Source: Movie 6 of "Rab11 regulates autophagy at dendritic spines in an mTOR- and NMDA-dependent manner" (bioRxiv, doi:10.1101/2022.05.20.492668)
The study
The authors use cultured rat hippocampal neurons to study autophagy at dendritic spines, and how mTOR activity and NMDA stimulation (a chemical model of long-term depression) relate to it.

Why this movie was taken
It belongs to the live autophagy assay. A neuron about three weeks in culture was transfected with EGFP-LC3 (green; LC3 is recruited to the membranes of forming autophagosomes) and Scarlet-I (cell-fill for shape). It was pre-incubated with the mTOR inhibitor INK128 (300 nM, 15 min), given NMDA (50 µM, 3 min), then returned to medium with INK128. One panel shows a fragment of a dendrite, EGFP-LC3 channel only; Scarlet-I, which outlines spines, is not shown here. In this assay, spinning-disc stacks were taken every 2 min and shown as maximum projections. The printed clock runs from 6' to 44', apparently counted from NMDA application. Scale bar 2.5 µm. The white arrowhead was added by the authors to mark a site of interest.

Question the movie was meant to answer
Does the EGFP-LC3 signal in and beside this dendrite change after the treatment, and if so, when and where?

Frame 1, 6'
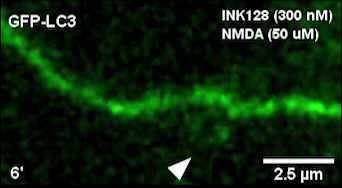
The dendrite carries EGFP-LC3 mostly as a diffuse cytosolic pool, the reserve from which autophagosomes can be built. When autophagy starts, LC3 is normally coupled to phosphatidylethanolamine on a growing phagophore, and diffuse signal condenses into a bright punctum. Active mTORC1 restrains this by inhibiting the ULK1 initiation complex; INK128 lifts that brake throughout the cell. NMDA adds a synaptic signal: calcium entering through NMDA receptors, which are concentrated on spines, activates phosphatases such as calcineurin, and AMPA receptors are internalised as synapses weaken. The experiment asks whether autophagosomes then form, and whether they do so in the shaft or at spines.

At 6', a few minutes after NMDA washout and with mTOR still inhibited, LC3 fills the shaft continuously but unevenly. Its brighter stretches blend into the shaft signal, so they could be thicker dendrite, small LC3-bearing membranes or noise; none stands out as a clear autophagosome. Beside the shaft, about 0.8 µm away where the arrowhead points, a weak patch of LC3 stands above background. The companion Scarlet-I recording of this dendrite shows a spine head and neck there, so the patch is probably LC3 in the shaft-facing part of the spine. The spine starts LC3-poor: relative to cell fill, its LC3 is only about a fifth of the shaft's. This is already a treated state, so later change can be measured only against this frame, not against an untreated dendrite.

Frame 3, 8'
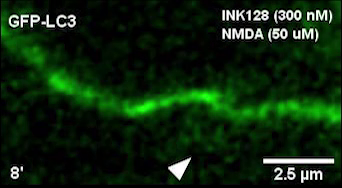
The dendrite has not yet assembled a recognisable autophagosome: LC3 remains a continuous pool along the shaft, with no compact punctum standing clear of it. The brighter stretches have shifted, with the signal evening out and weakening in the segment beyond the arrowhead while elongated stretches nearer the middle and other end brighten. Soluble LC3 can diffuse over micrometres within seconds, so lasting enrichment would need membrane binding or a locally larger dendritic volume. These stretches do not keep their place or shape over two minutes, so they are more likely small changes in dendrite shape, mobile LC3-bearing membranes or noise than growing phagophores; single frames cannot separate these.

Beside the shaft, the faint LC3 patch has sunk to background, although the companion Scarlet-I recording shows the spine still in place and almost as bright as at 6'. The spine has therefore not vanished or left focus; it simply holds too little LC3 to be seen clearly. Eight minutes on the clock, with mTOR inhibited, has produced no visible LC3 recruitment at the marked site.

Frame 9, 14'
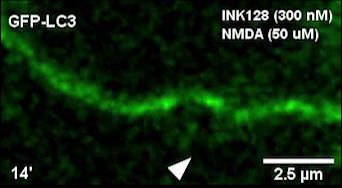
The dendrite still holds LC3 mainly as a cytosolic pool, with no autophagosome established at the marked site by 14'. The bright stretch at the bend in the shaft kept its place from 8' to 12', longer than I allowed, before fading by 14'. The Scarlet-I cell fill is also persistently strong just beside that bend, so a locally larger volume probably explains part of it; it never rounded up into a punctum clear of the shaft.

At 14' two short bright segments flank a dimmer gap in the shaft near the arrowhead. The cell fill is not thinner in the gap than before, so local narrowing is an unlikely cause. Soluble LC3 would also refill a real depletion within seconds, which leaves fluctuation in a weak signal, an organelle excluding LC3, or image compression rather than LC3 drained into a phagophore. The segments are new in this frame, and only persistence would make them candidate autophagosomes.

Between shaft and arrowhead, a faint LC3 patch lies just above background, but it is more than a micrometre from the 6' patch and has no cell fill beneath it, so it is not spine cytosol. The spine itself is still outlined by Scarlet-I, more weakly than at 6', and contains almost no detectable LC3. Recruitment has not begun there.

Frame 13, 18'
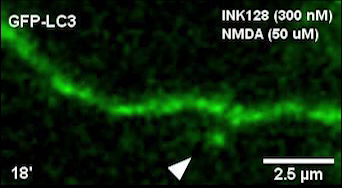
The dendrite now shows its first good candidate for local autophagosome formation. Beside the shaft and about 0.8 µm from it, LC3 gathers into a weak patch at 16', which by 18' is a compact punctum about half a micrometre across and nearly as bright as the shaft. The punctum overlaps the spine head seen in the companion Scarlet-I recording. Spine fill is nearly unchanged from 16' to 18' while spine LC3 rises roughly fourfold, so swelling or a return to focus cannot explain the gain: LC3 is being concentrated in the spine. With mTOR inhibition already relieving ULK1, a local signal left by NMDA could start a phagophore there, with lipidated LC3 concentrating on its membrane. In other cultured hippocampal neurons, NMDA raises dendritic LC3 puncta within 15 minutes, and blocking VPS34 or ULK1 prevents it (PMC8814153). A vesicle arriving from the shaft could look similar; no transit is visible, but two-minute sampling could miss one.

The shaft gap is still dim at 16' and refills by 18', which argues against lasting LC3 depletion, and the flanking segments merge into the uneven shaft pool. The faint patch at 14' lay about a micrometre along from this punctum and outside the spine, so it was not the precursor.

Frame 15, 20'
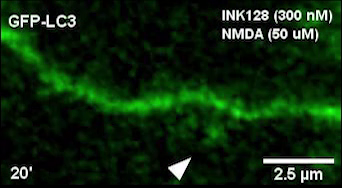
The LC3 focus in the spine stays in place but weakens. By 20' it is dimmer and less compact, fainter than the shaft, though still within about a quarter of a micrometre of its 18' position and above background. Staying put favours LC3 held in the spine over a vesicle passing through. The Scarlet-I cell fill in the spine does not fall between 18' and 20', so shrinkage or the whole spine tilting out of focus does not explain the fading; about 30% of the LC3 signal is lost from the spot itself. A growing phagophore is therefore not yet established: lipidated LC3 on an expanding membrane should hold or gain signal. The membrane may be small and unstable, with LC3 being released, or so small that a slight shift within the spine changes its signal. Quenching of EGFP in an acidified autolysosome seems unlikely so soon after the focus appeared.

A second faint LC3 patch shows about 0.7 µm along, closer to the shaft and near the 14' patch. It is barely above background and has no cell fill beneath it, so it is probably noise or haze rather than another spine. The shaft keeps its uneven LC3 pool, with no distinct autophagosome.

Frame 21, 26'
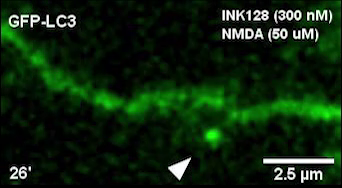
The dendrite is now concentrating LC3 into what is probably a growing autophagosome in the spine. The focus that had faded at 20' recovers at 22', tightens at 24' and by 26' is a round punctum about half a micrometre across, clearly brighter than the shaft and holding about twice the LC3 it had at 20'. It lies over the shaft-facing side of the spine head in the companion Scarlet-I recording, where cell fill has not risen. LC3 relative to fill in the spine is now about five times its 6' value and has caught up with the shaft, so spine swelling or refocusing does not explain it; LC3 is probably being lipidated onto a phagophore, although an EGFP-LC3 aggregate remains possible.

The punctum brightens almost in place, with no vesicle seen arriving, which favours local assembly over minutes. The fading at 20' was therefore a dip, not a failed start. The shaft does not brighten overall and its uneven stretches keep changing, so recruitment is local even though mTOR is inhibited cell-wide.

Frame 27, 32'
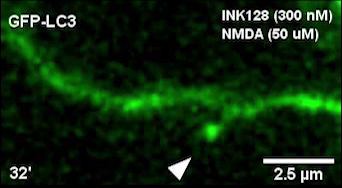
The spine is now holding its LC3-rich structure rather than building it further. The punctum is present at every time point from 26' to 32', and its total LC3 is steady to within about 10%. It shifts by about a fifth of a micrometre toward the shaft between 30' and 32', but LC3 in the shaft shifts the same way while the Scarlet-I spine does not, so this is probably image drift rather than transport. By 32' it is still compact and about as bright as the brightest shaft stretches, though both are clipped in the display, so that comparison is weak. It looks stretched at 30', but the shaft is streaky in that frame too, so this is probably an imaging effect.

Ten minutes of continuous signal since 22' argues against a passing vesicle and fits a phagophore nearing completion or a closed autophagosome, since LC3 trapped on the inner membrane would keep it visible. A stable aggregate would also persist. At 32' faint LC3 leads from the punctum toward the shaft, along the course of the spine neck in the cell fill. Nothing is seen leaving along it.

In the shaft, the dim break near the spine at 26' has largely refilled by 28'; the cell fill was not reduced there at 26', so it was not a thin segment. Two elongated stretches are brighter at 32', but neither forms a separate punctum.

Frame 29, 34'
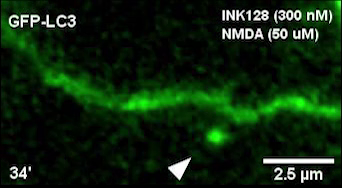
The dendrite keeps its LC3-rich structure beside the shaft, probably as a nearly complete or closed autophagosome still held in the spine. At 34' the punctum is as compact as before, and its total LC3 remains within the range it has held since 26', so LC3 is neither clearly building up further nor being lost. The lack of dimming does not show that it has avoided lysosomes: in axons of hippocampal neurons, EGFP on the inner membrane escapes acid until that membrane breaks down about 100 minutes after biogenesis, well after the first fusion (PMC12005456). The punctum shifts by about a quarter of a micrometre, but the neighbouring shaft shifts a little the same way, so much of this is probably drift rather than transport of the vesicle.

The faint LC3 link toward the shaft at 32' is gone, leaving a dark gap. The Scarlet-I cell fill still bridges that gap weakly, so the spine neck is present but holds too little LC3 to see.

In the shaft, the bright stretch beyond the spine fades and narrows, while the one near the middle persists but still blends into the cytosolic pool. Neither is a clear autophagosome.

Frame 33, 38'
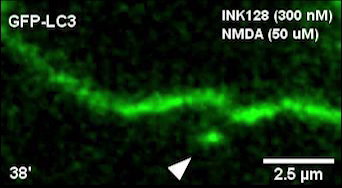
The shaft is now filling with more LC3, while the spine-side structure keeps most of its own. From 34' to 38' LC3 along the shaft rises by about a quarter, but the Scarlet-I cell fill does not rise with it, so a thicker dendrite or better focus is an unlikely cause. More soluble LC3 has probably entered this thin branch; the gain is spread along the shaft and forms no separate punctum, so it is not autophagosome formation.

The punctum is full and bright at 36'. By 38' its bright core is smaller and flatter, its total LC3 is down by about a fifth, and it has a dim tail on the side away from the nearby shaft break; its position has hardly changed. Bleaching is an unlikely cause because the shaft brightens at the same time. If the loss is real, a closed autophagosome could be shedding LC3 from its outer membrane, or beginning to acidify, which would quench EGFP. The shaft is streaky at 38' too, and the similar stretching at 30' reversed, so a focus or movement effect is just as likely; one frame cannot decide.

At 36' a faint LC3 link again reaches toward the shaft along the spine neck, but no vesicle is seen leaving along it. The shaft, continuous at 36', shows a dim break near the spine at 38'. The cell fill is somewhat lower there now but was not at the 26' break, so a fixed thin segment does not explain both.

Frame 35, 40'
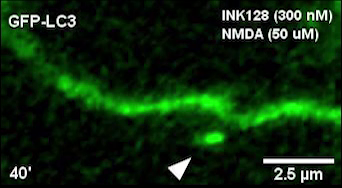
The spine-side structure has not lost its LC3: by 40' the punctum is full and bright again, its total LC3 back to the 36' level, and it has hardly moved. This corrects the possible loss I raised at 38', which was probably a focus or movement effect. EGFP quenched in an acidified autolysosome, or LC3 stripped from the outer membrane, would not be expected to recover within two minutes. Eighteen minutes after its recovery at 22', the structure therefore still looks like an autophagosome, or a nearly closed phagophore, that has not visibly left the spine. A stable EGFP-LC3 aggregate would also behave this way.

A dim tail remains on the side away from the shaft break. It overlies the spine head in the Scarlet-I recording, so it may be LC3 in spine cytosol, but it is weak. No LC3 link reaches the shaft.

The higher LC3 level in the shaft persists at 40', about a third above 34', again without a matching rise in cell fill. The break seen at 38' has partly refilled, but a weak stretch remains there. The cell fill runs through it at near-normal strength, so this is not a thin segment of dendrite. The shaft still shows no separate punctum.

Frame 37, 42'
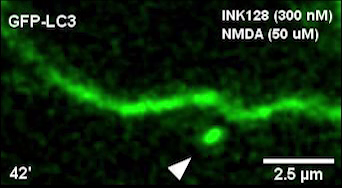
The spine-side structure is gaining LC3 again after a long plateau. By 42' the punctum is a compact oval about 0.7 µm long, slightly larger than at 40', with about an eighth more total LC3, and it has moved only about 0.1 µm. The Scarlet-I cell fill in the spine does not rise with it. An autophagosome or phagophore may therefore be adding membrane or LC3, perhaps helped by the larger LC3 pool now in the shaft; a growing EGFP-LC3 aggregate still fits too.

Staying in place for twenty minutes since its recovery is not in itself unusual: in axons of hippocampal neurons, new autophagosomes start retrograde transport within 30 minutes of biogenesis (PMC12005456). A vesicle in a spine could be held longer by poor microtubule access or a narrow neck, but both are guesses.

The dim tail seen at 38' and 40' is gone, so it was not a lasting LC3 compartment. No LC3 link reaches the shaft.

The shaft pool remains about as high as at 38'. The weak segment near the spine has filled further and includes a small brighter spot, but this blends into the cytosolic pool and is new, so it is not yet a candidate autophagosome.

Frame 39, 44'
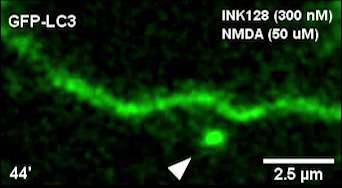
The dendrite ends the movie with its LC3-rich structure still in the spine and still growing. At 44' the punctum is rounder, has moved only about 0.1 µm and holds about a quarter more LC3 than at 40', the highest level in the movie. It now outshines the shaft partly because it has gained and partly because the middle shaft stretches have dimmed a little. The Scarlet-I cell fill in the spine is no higher, so this is LC3 enrichment, not spine swelling. The structure is probably an autophagosome or a phagophore still taking up LC3; an EGFP-LC3 aggregate remains possible. Its steady EGFP does not rule out lysosome fusion, because inner-membrane breakdown in neurons may take much longer than this recording.

The shaft segment near the spine is continuous and brighter, and its small spot from 42' has blended into that stretch, so it was not an autophagosome. The shaft pool as a whole remains above its level before 36'.

Over the movie, lasting LC3 recruitment into a punctum in this fragment appears only at the marked spine, first at 18' and established by 26'. That fits local initiation after NMDA while mTOR is inhibited, but without an untreated or single-drug dendrite it cannot separate NMDA's effect from INK128's.

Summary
Neurons make autophagosomes by coupling cytosolic LC3 to lipid on a growing phagophore, so diffuse EGFP-LC3 condenses into a punctum. mTORC1 normally restrains initiation through ULK1. INK128 lifts this brake cell-wide, while NMDA receptor activation adds a signal at synapses.

From 6' to 14' the dendrite kept LC3 mainly as an uneven shaft pool. The companion Scarlet-I recording shows a spine at the marked site throughout, but it held little LC3. LC3 gathered there weakly at 16' and formed a compact focus by 18', about 0.8 µm from the shaft. The focus faded at 20', recovered at 22' and outshone the shaft by 26'. It then held its LC3 to 38', apart from a reversible flattening at 38', and gained about a quarter more from 40' to 44'. Spine cell fill did not rise, so this is LC3 enrichment, not spine swelling. It was probably an autophagosome or phagophore in the spine, though an EGFP-LC3 aggregate is possible. From 36' LC3 in the shaft also rose by roughly a third without more cell fill, but formed no separate punctum.

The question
Yes, LC3 changes in and beside the dendrite, and the movie shows this clearly. The marked spine holds only a faint patch at 6', a compact focus at 18', and a bright punctum from 26' to 44'; the frames at 6', 18', 26' and 44' show the sequence. LC3 relative to cell fill in the spine rises about fivefold from 6' to 26' and about eightfold by 44'. The shaft gains LC3 late and diffusely.

What this means is answered only partly. The spine location is supported by Scarlet-I, within the limits of a projected image. One dendrite, with no pre-treatment frame or control, cannot show that NMDA caused the change, or separate its effect from that of INK128; the overview recording marks three further sites, but in the same treated neuron. Elsewhere, NMDA raised dendritic LC3 puncta within 15 minutes in hippocampal cultures (PMC8814153), which fits this timing. LC3 alone cannot prove autophagosome identity.

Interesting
First, the LC3 structure stays within about 0.35 µm from 18' to 44', without visible departure or lasting dimming. Neither is strong evidence of trapping or immaturity: in axons, transport starts within 30 minutes of biogenesis, and inner-membrane breakdown, which exposes EGFP to acid, comes at about 100 minutes (PMC12005456). In slices after LTD, complete autophagic vesicles gathered in the shaft near spine bases, while spine heads often held only small, incompletely sealed vesicles (PMC8814153). A phagophore still open in the spine is therefore a live possibility. Longer imaging with a lysosome marker, and correlative electron microscopy, would tell.

Second, the shaft's LC3 rises after 34' while its cell fill does not, and the rise is not shared across the whole neuron. LC3 may be redistributing into this thin branch, and could feed the punctum's late growth. Confidence in the rise is moderate to high, in its cause low. Photoactivatable EGFP-LC3 released in the parent dendrite would test it.

Third, the focus dims at 20' before recovering while the spine's fill is unchanged, perhaps because an early phagophore is unstable. Confidence is low, since this is one time point. Faster volumetric imaging with an ATG13 or WIPI2 reporter would tell, and lipidation-deficient LC3 (G120A) would test for aggregation.

